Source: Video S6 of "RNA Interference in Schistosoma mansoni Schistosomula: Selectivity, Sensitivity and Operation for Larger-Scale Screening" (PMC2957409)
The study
The authors work out conditions for RNA interference in schistosomula of the parasitic flatworm Schistosoma mansoni. The schistosomula are made by mechanically shearing the tails from infective cercariae. Culture medium, double-stranded RNA delivery, dose and timing are all tested.

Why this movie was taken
It is one of seven movies, one per culture medium, from a comparison made before the RNAi experiments. Here 200-300 schistosomula (Puerto Rican isolate, no dsRNA) were kept in a 96-well plate in 200 µl RPMI 1640 with 10 mM HEPES, 2 mM glutamine, 5% FBS, penicillin and streptomycin, at 37°C and 5% CO2. The time-lapse was recorded on day 7 of incubation. It is a single transmitted-light view from an inverted microscope (10x), with no fluorescent marker or stain. The frame interval and total duration are not stated, and the two frames supplied carry no clock or scale bar.

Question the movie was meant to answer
What are the translucency, shape and motility of schistosomula after a week in this medium, and how much do they vary between individuals?

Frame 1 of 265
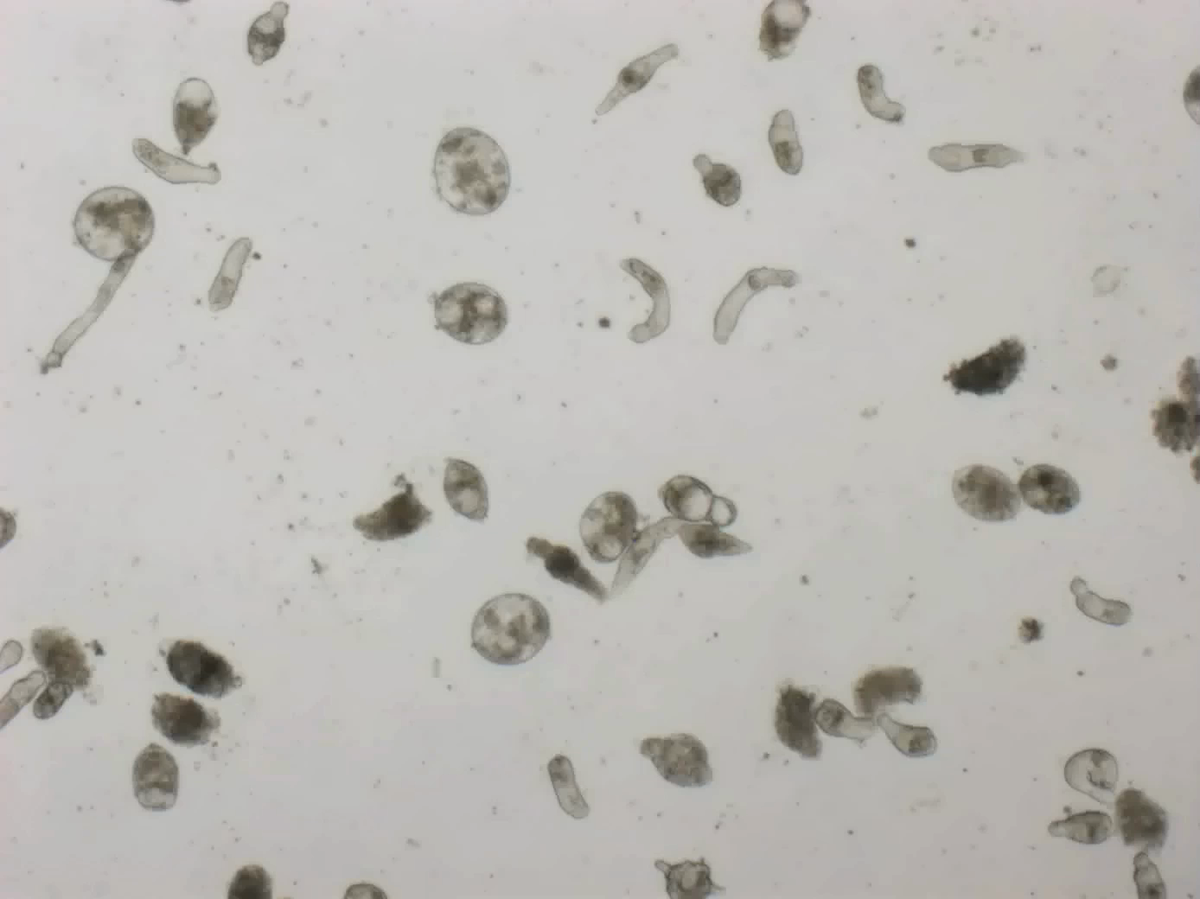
These are week-old schistosomula, each a larval flatworm bounded by a living syncytial tegument over circular and longitudinal muscle. In healthy larvae, circular contraction lengthens the body and longitudinal contraction shortens it, while the tegument and flame-cell excretory system help control ions and water. Shearing off the cercarial tail starts the switch to parasitic life, including remodelling of the surface membrane. The movie asks how well RPMI with 5% serum sustains that body, judged by translucency, shape and movement, before any gene is silenced.

The population has already diverged. Many larvae keep a clear, smooth-edged body, caught slender, curved or constricted as working muscle would leave them; the darker patch inside some is probably the developing gut. Others have ballooned into spheres with clear spaces between clumped tissue, and one in the central group bears blister-like bulges. This suggests failed water control or a damaged tegument, though their viability is uncertain. The opaque, granular bodies with ragged outlines are most likely dead and disintegrating. One sphere adjoins a long, narrow process, perhaps a retained tail or a neighbouring larva. With no dsRNA present, this spread must reflect culture, preparation or differences between individuals. A single frame cannot show motility; later frames must test which postures are actively changing.

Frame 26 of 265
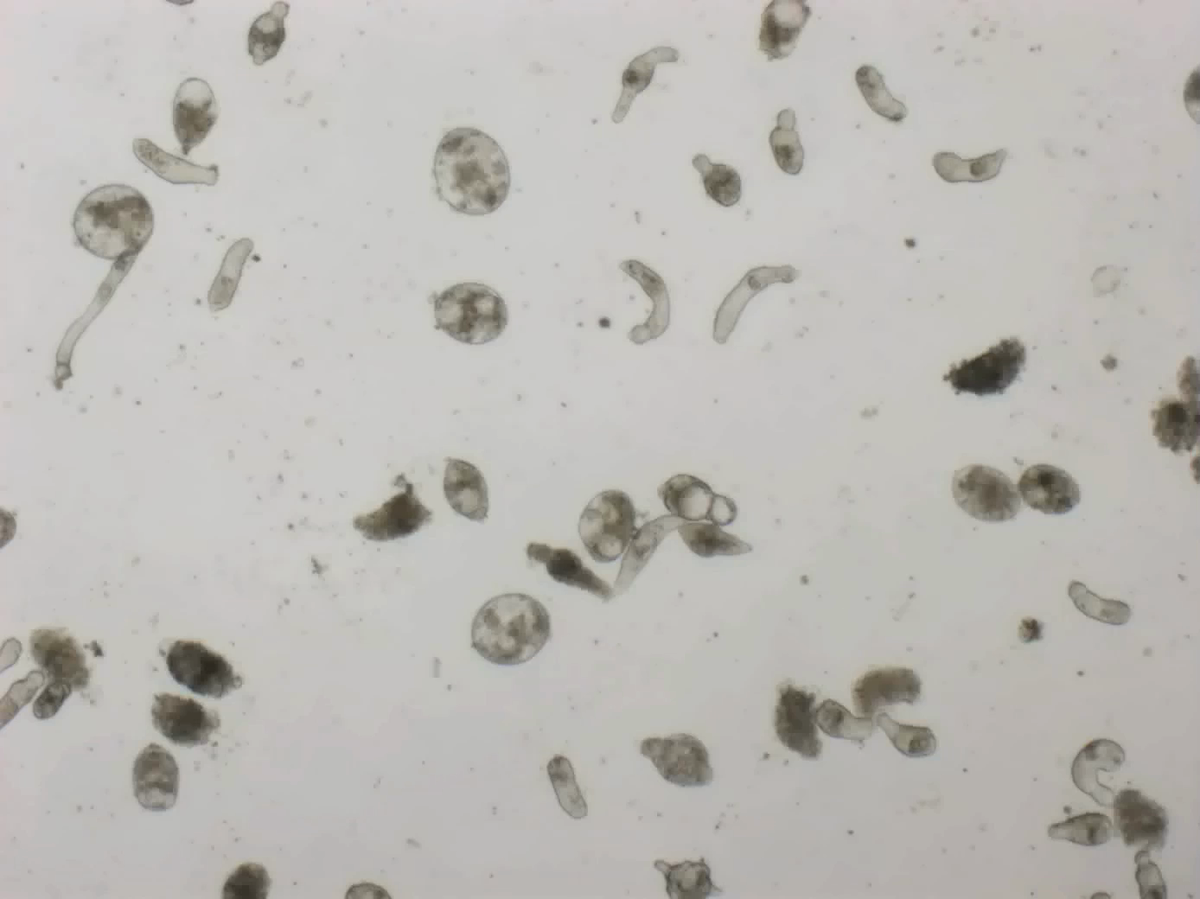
Muscle is working in a minority of the larvae, which reshape where they lie and hardly travel. One slender larva near the dark, ragged body shortens and thickens early, then stays curved. This fits longitudinal contraction pushing tissue outward at roughly constant volume, with greater shortening on one side producing the bend. Its spindle-shaped neighbour bends later, and another larva pushes out a narrow end beyond a constriction, probably by local circular squeezing. With this timing differing between neighbours, fluid drift is an unlikely cause.

The long process beside the sphere swings its free end while the sphere stays put, so it is more likely a living larva, or the muscular part of one, than a retained tail. At the lower edge group, a rounded, clear body opens into a hook, so its roundness was at least partly posture rather than fixed swelling.

The large spheres and granular bodies show no clear movement, consistent with lost function. Two clear, curved larvae also barely change, so translucency alone does not predict activity here.

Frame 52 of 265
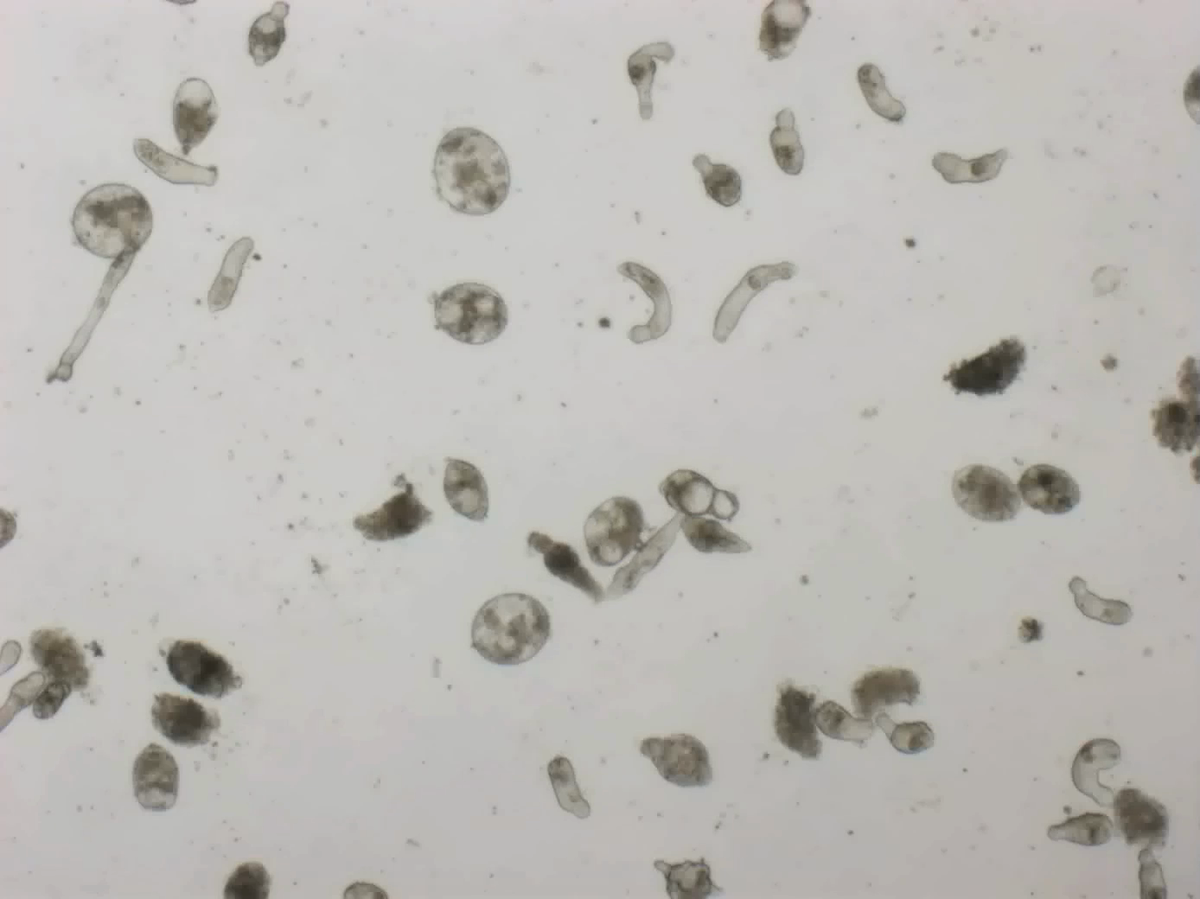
Local muscle contraction still reshapes the same minority of larvae, and an active body can now be seen moving inactive ones. In the central group, the clear larva arched against a swollen sphere flattens its arch slowly, then straightens quickly into a spindle near the end. In that late phase the sphere shifts and turns and the dark constricted larva touching the other end begins to swing, neither changing shape, so both were probably pushed or dragged. Displacement alone is therefore poor evidence of life in this crowded well.

The slender larva that was stretched out near the upper edge folds into a sharp hook and shortens in the same late phase, probably by longitudinal contraction stronger on one side. Another larva, among the opaque bodies below, draws its main body into a rounder form behind a narrow neck, and a previously blunt, clear larva squeezes out a small knob. Circular muscle tightening locally would do this by displacing tissue along the body. The long process beside the other sphere keeps swinging slowly, supporting living muscle.

The granular bodies and isolated spheres stay still. The active larvae flex without travelling, which need not mean weakness, because such bending can be normal for larvae lying free in a well.

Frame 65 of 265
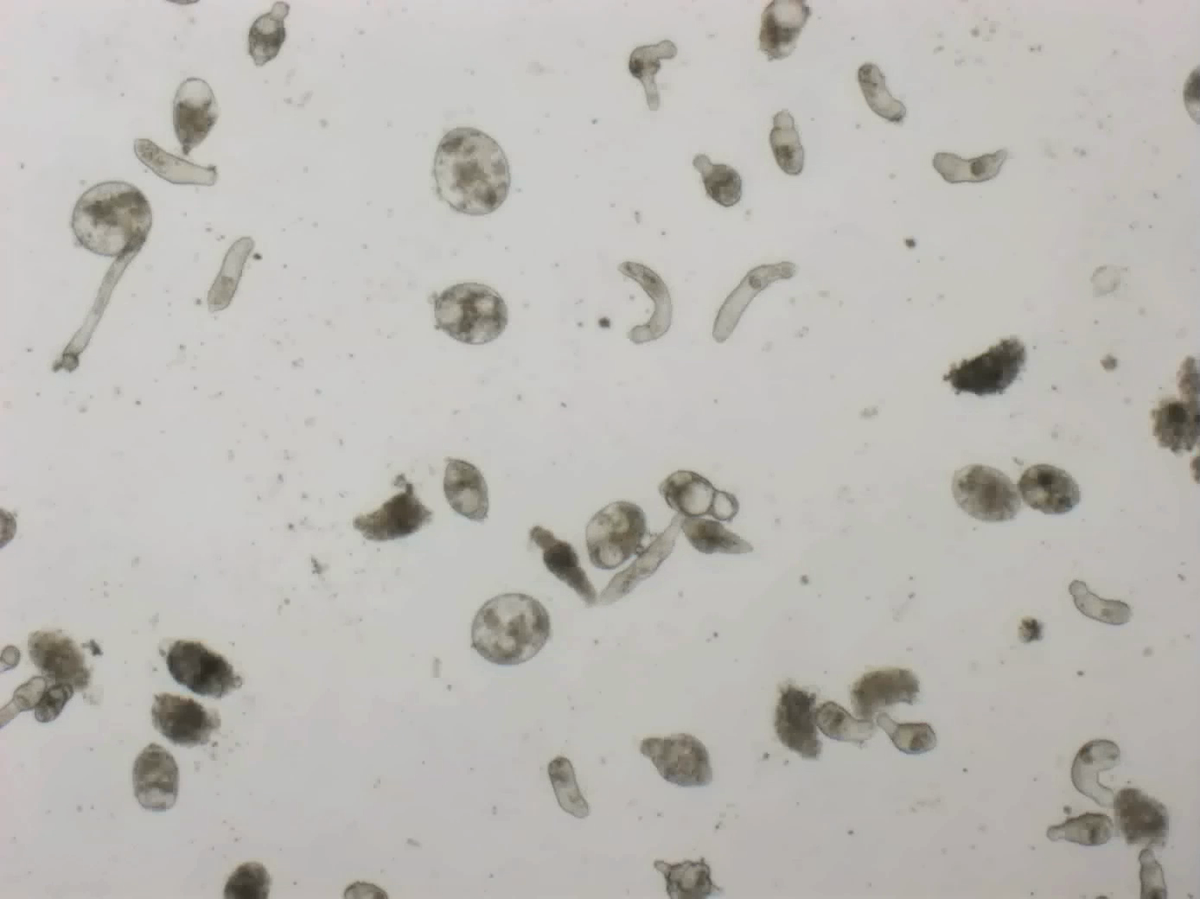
The active larvae are cycling their muscles, with contractions that partly reverse. The blunt larva that had squeezed out a knob now has a broader, less pinched end, and the necked larva among the opaque bodies lets its rounded main body lengthen slightly. Relaxing circular muscle in the first and longitudinal muscle in the second would explain this, so these constrictions are working postures rather than fixed deformities.

Elsewhere longitudinal contraction probably dominates. At the left edge, beneath and beside a granular body, one clear larva draws its long body into a shorter, thicker form behind a neck, and its small clear neighbour rounds up late. The long process draws in its free end, which thickens and darkens, partly perhaps because it tilts out of focus; its sphere shifts only slightly. The hooked larva near the upper edge shortens and kinks more tightly, then begins to ease just before the end. In the central group, the straightened clear larva shifts its pointed end, and the adjoining sphere and tapered dark larva move slightly with it, consistent with contact.

The isolated spheres and granular bodies show no contraction of their own. Motility is therefore slow and local.

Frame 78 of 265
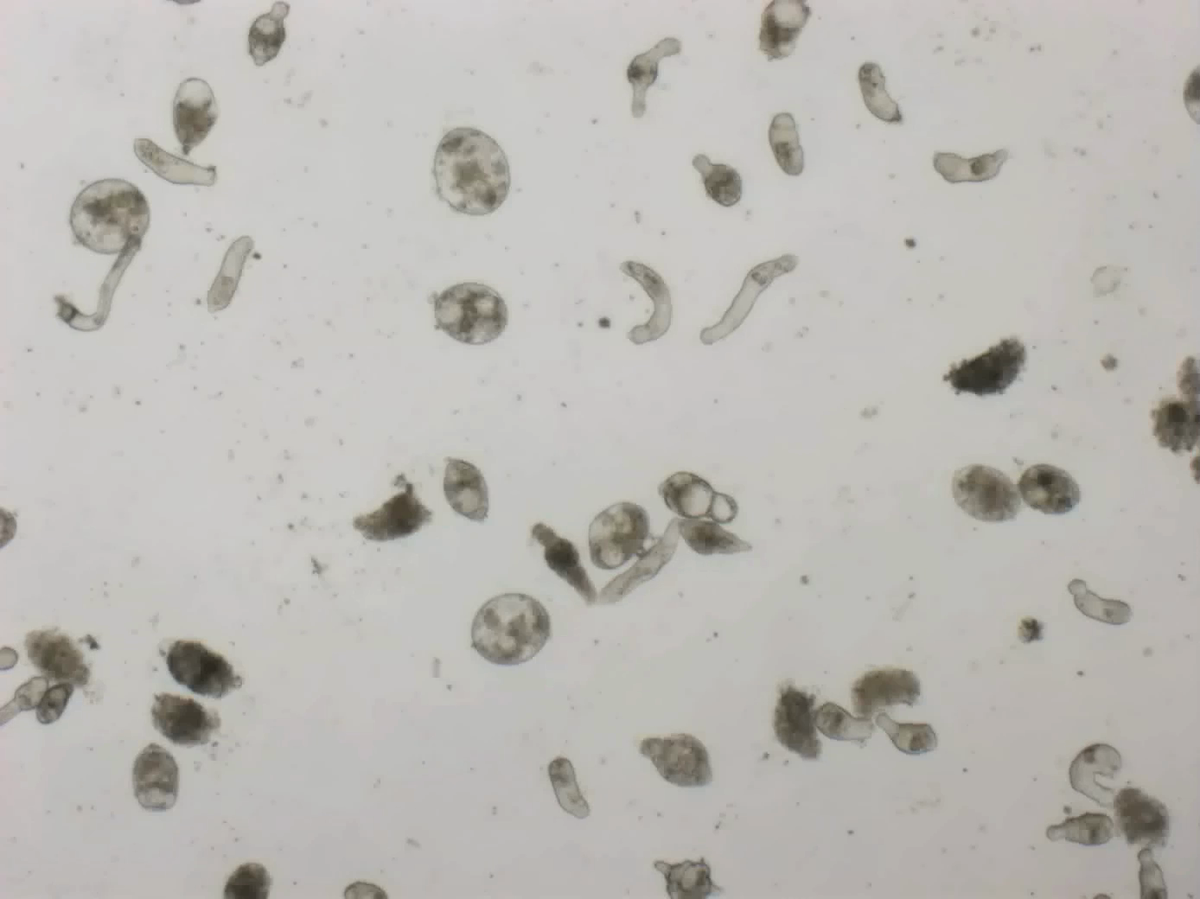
Opposing muscle layers are now producing opposite movements in neighbouring larvae. The strongest is in the long process beside the sphere: its outer third bends progressively into a hook while the stretch nearest the sphere stays fairly straight. Longitudinal muscle is probably shortening one side of that segment only. Such a local, sustained bend would be hard for fluid drift to produce, and the sphere barely moves.

The kinked larva near the upper edge reverses its earlier posture, opening its hook and lengthening. Longitudinal muscle is probably relaxing while circular muscle squeezes the body out. Below it, the long slender larva narrows along its lower half and extends that end into a small knob, which fits circular contraction displacing tissue. Another larva nearby loses its pinched end and becomes smoothly rounded.

The remaining spheres and granular bodies keep their shapes. The active larvae can therefore still alternate contraction and extension, but they remain essentially in place.

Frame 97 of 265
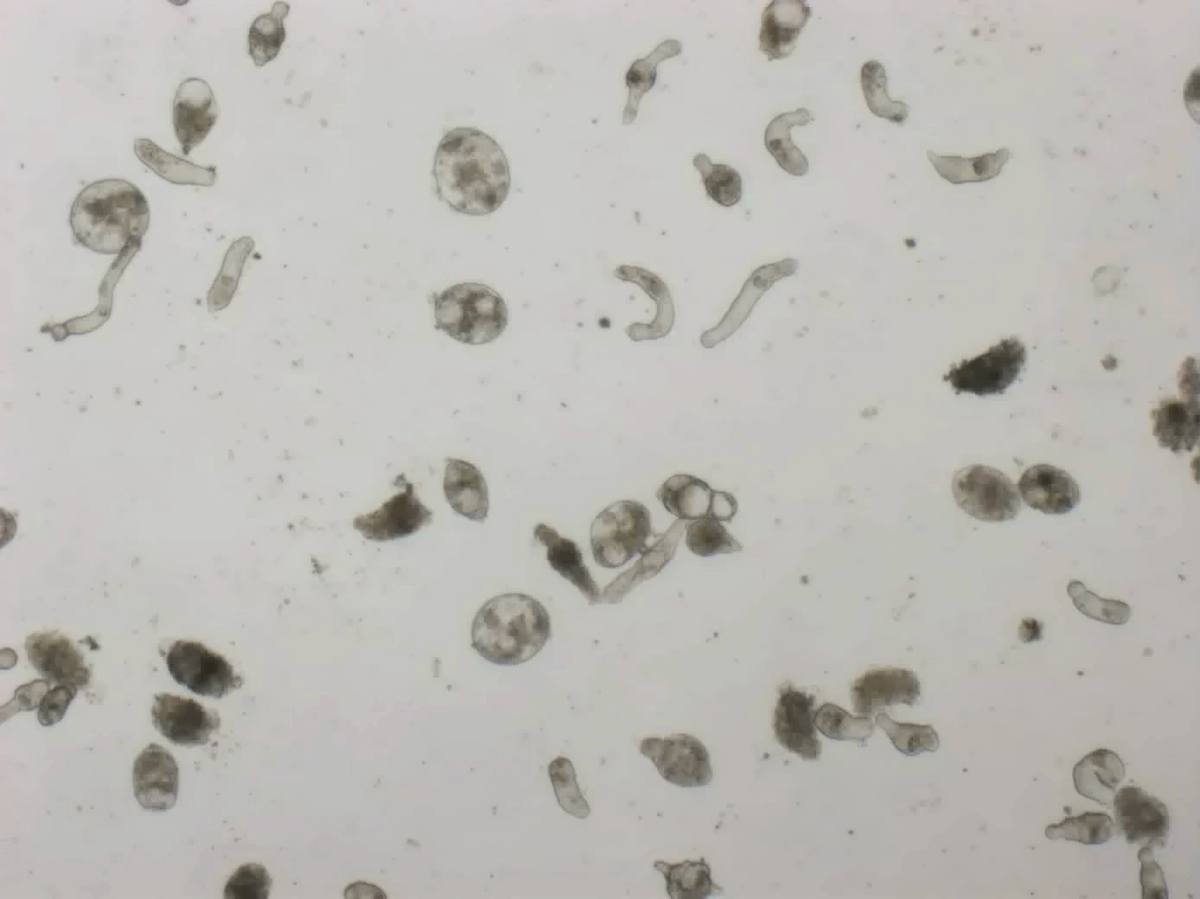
Longitudinal and circular muscle continue to alternate, and one dark larva now proves contractile. In the central group, the tapered dark larva draws in its pointed end and becomes short and plump, as longitudinal shortening would produce. Its earlier small shifts therefore need not have been only passive contact, and darkness alone does not mark a larva as dead.

The clearest extension comes from the rounded larva near the upper edge, which pushes out a narrow end early and holds it in a hook. Circular squeezing probably lengthens that end while longitudinal muscle shortens one side. The long process beside the sphere does the reverse: its hook opens and the free end reaches outward, so that bend was a reversible posture. In the lower edge group, the hooked clear larva curls almost closed again.

The spheres and ragged granular bodies keep their shapes. Active larvae still do not crawl, though the movement is spread among more individuals than the most active few suggested.

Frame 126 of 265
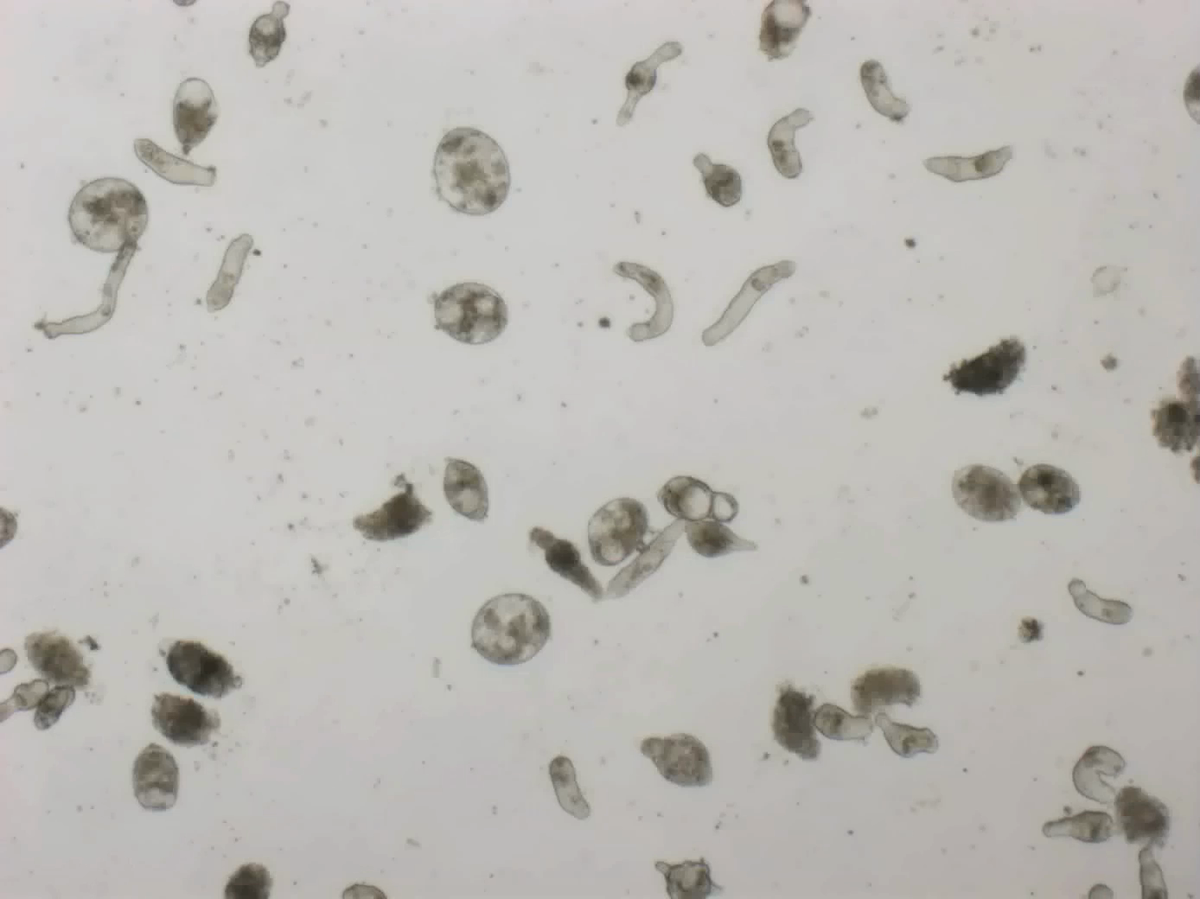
Several larvae are now releasing bends and contractions, as longitudinal muscle probably relaxes and circular muscle restores length. In the central group, the tapered dark larva quickly pushes its pointed end back out and largely holds it, while the main body stays rounded. This reversal strengthens the case that it is alive and contractile, despite its darkness.

Near the upper edge, the larva holding a hook opens it early, and the curved spindle-shaped larva straightens more gradually. In the lower edge group, the almost closed clear larva opens into a hook again, so its curling repeats. The long process beside the sphere reaches a little farther and its free end tapers, which fits circular squeezing.

The spheres and granular bodies show no shape change of their own. Muscle control therefore persists in the active larvae as repeated contraction and recovery, still without clear crawling; lack of coordinated attachment and release is one possible reason.

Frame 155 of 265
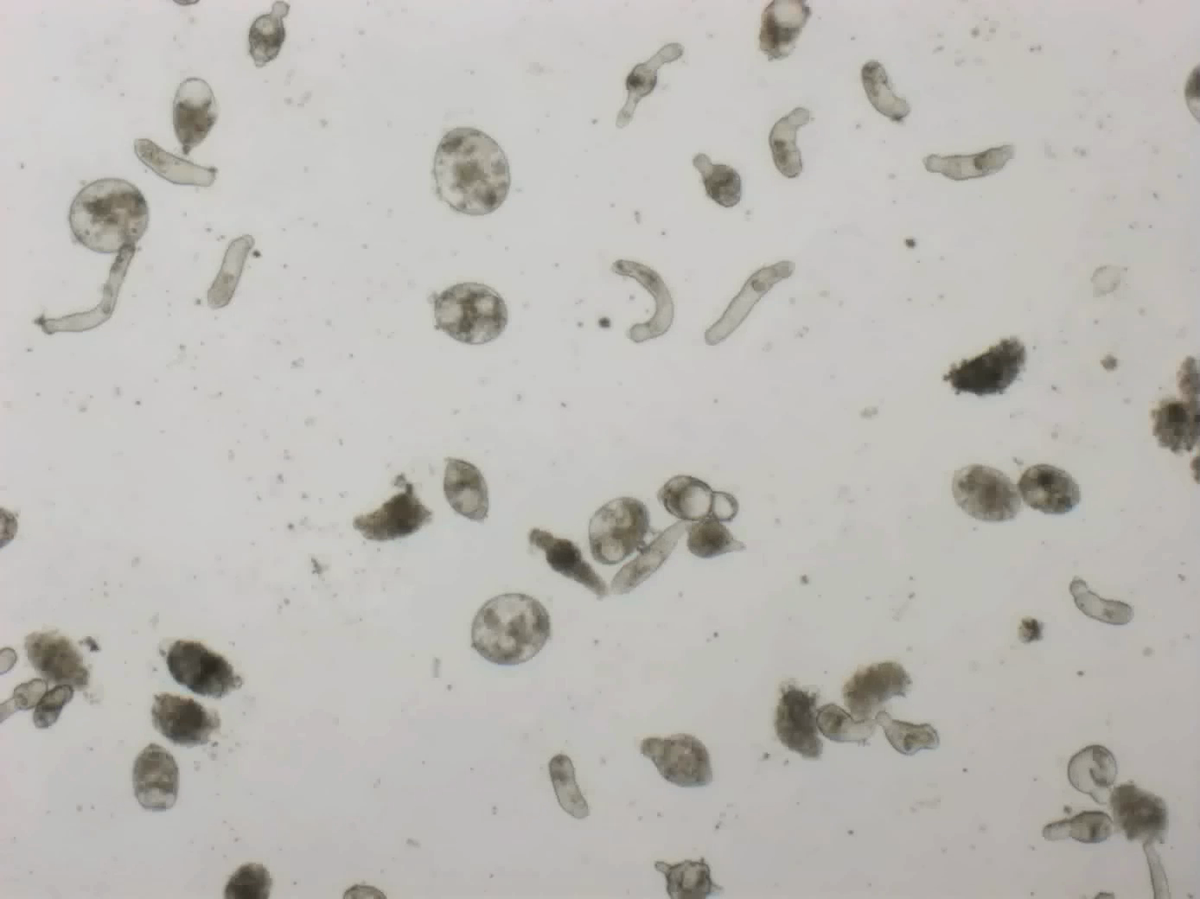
Muscle activity now shows most clearly where larvae are crowded at the lower edge. The hooked clear larva curls almost closed again early and holds that posture, as sustained longitudinal shortening on one side would produce. This repeats its earlier curling. Its neighbour rounds up behind a narrower neck, while the larva below thins into a slender process. Local circular contraction probably squeezes both, so the layers are working in different patterns in adjoining bodies.

In the central group, the tapered dark larva draws in part of its pointed end again late on, and the spindle-shaped clear larva draws its lower end slightly away from the darker one it touched.

The granular body above the two necked larvae tilts without clear contraction of its own. The larvae beneath it reshape slightly, so it was probably nudged by contact. The large spheres keep their shape, and the long process has nearly stopped moving. Activity in individual larvae is therefore intermittent, and a brief pause would not show that a larva is dead.

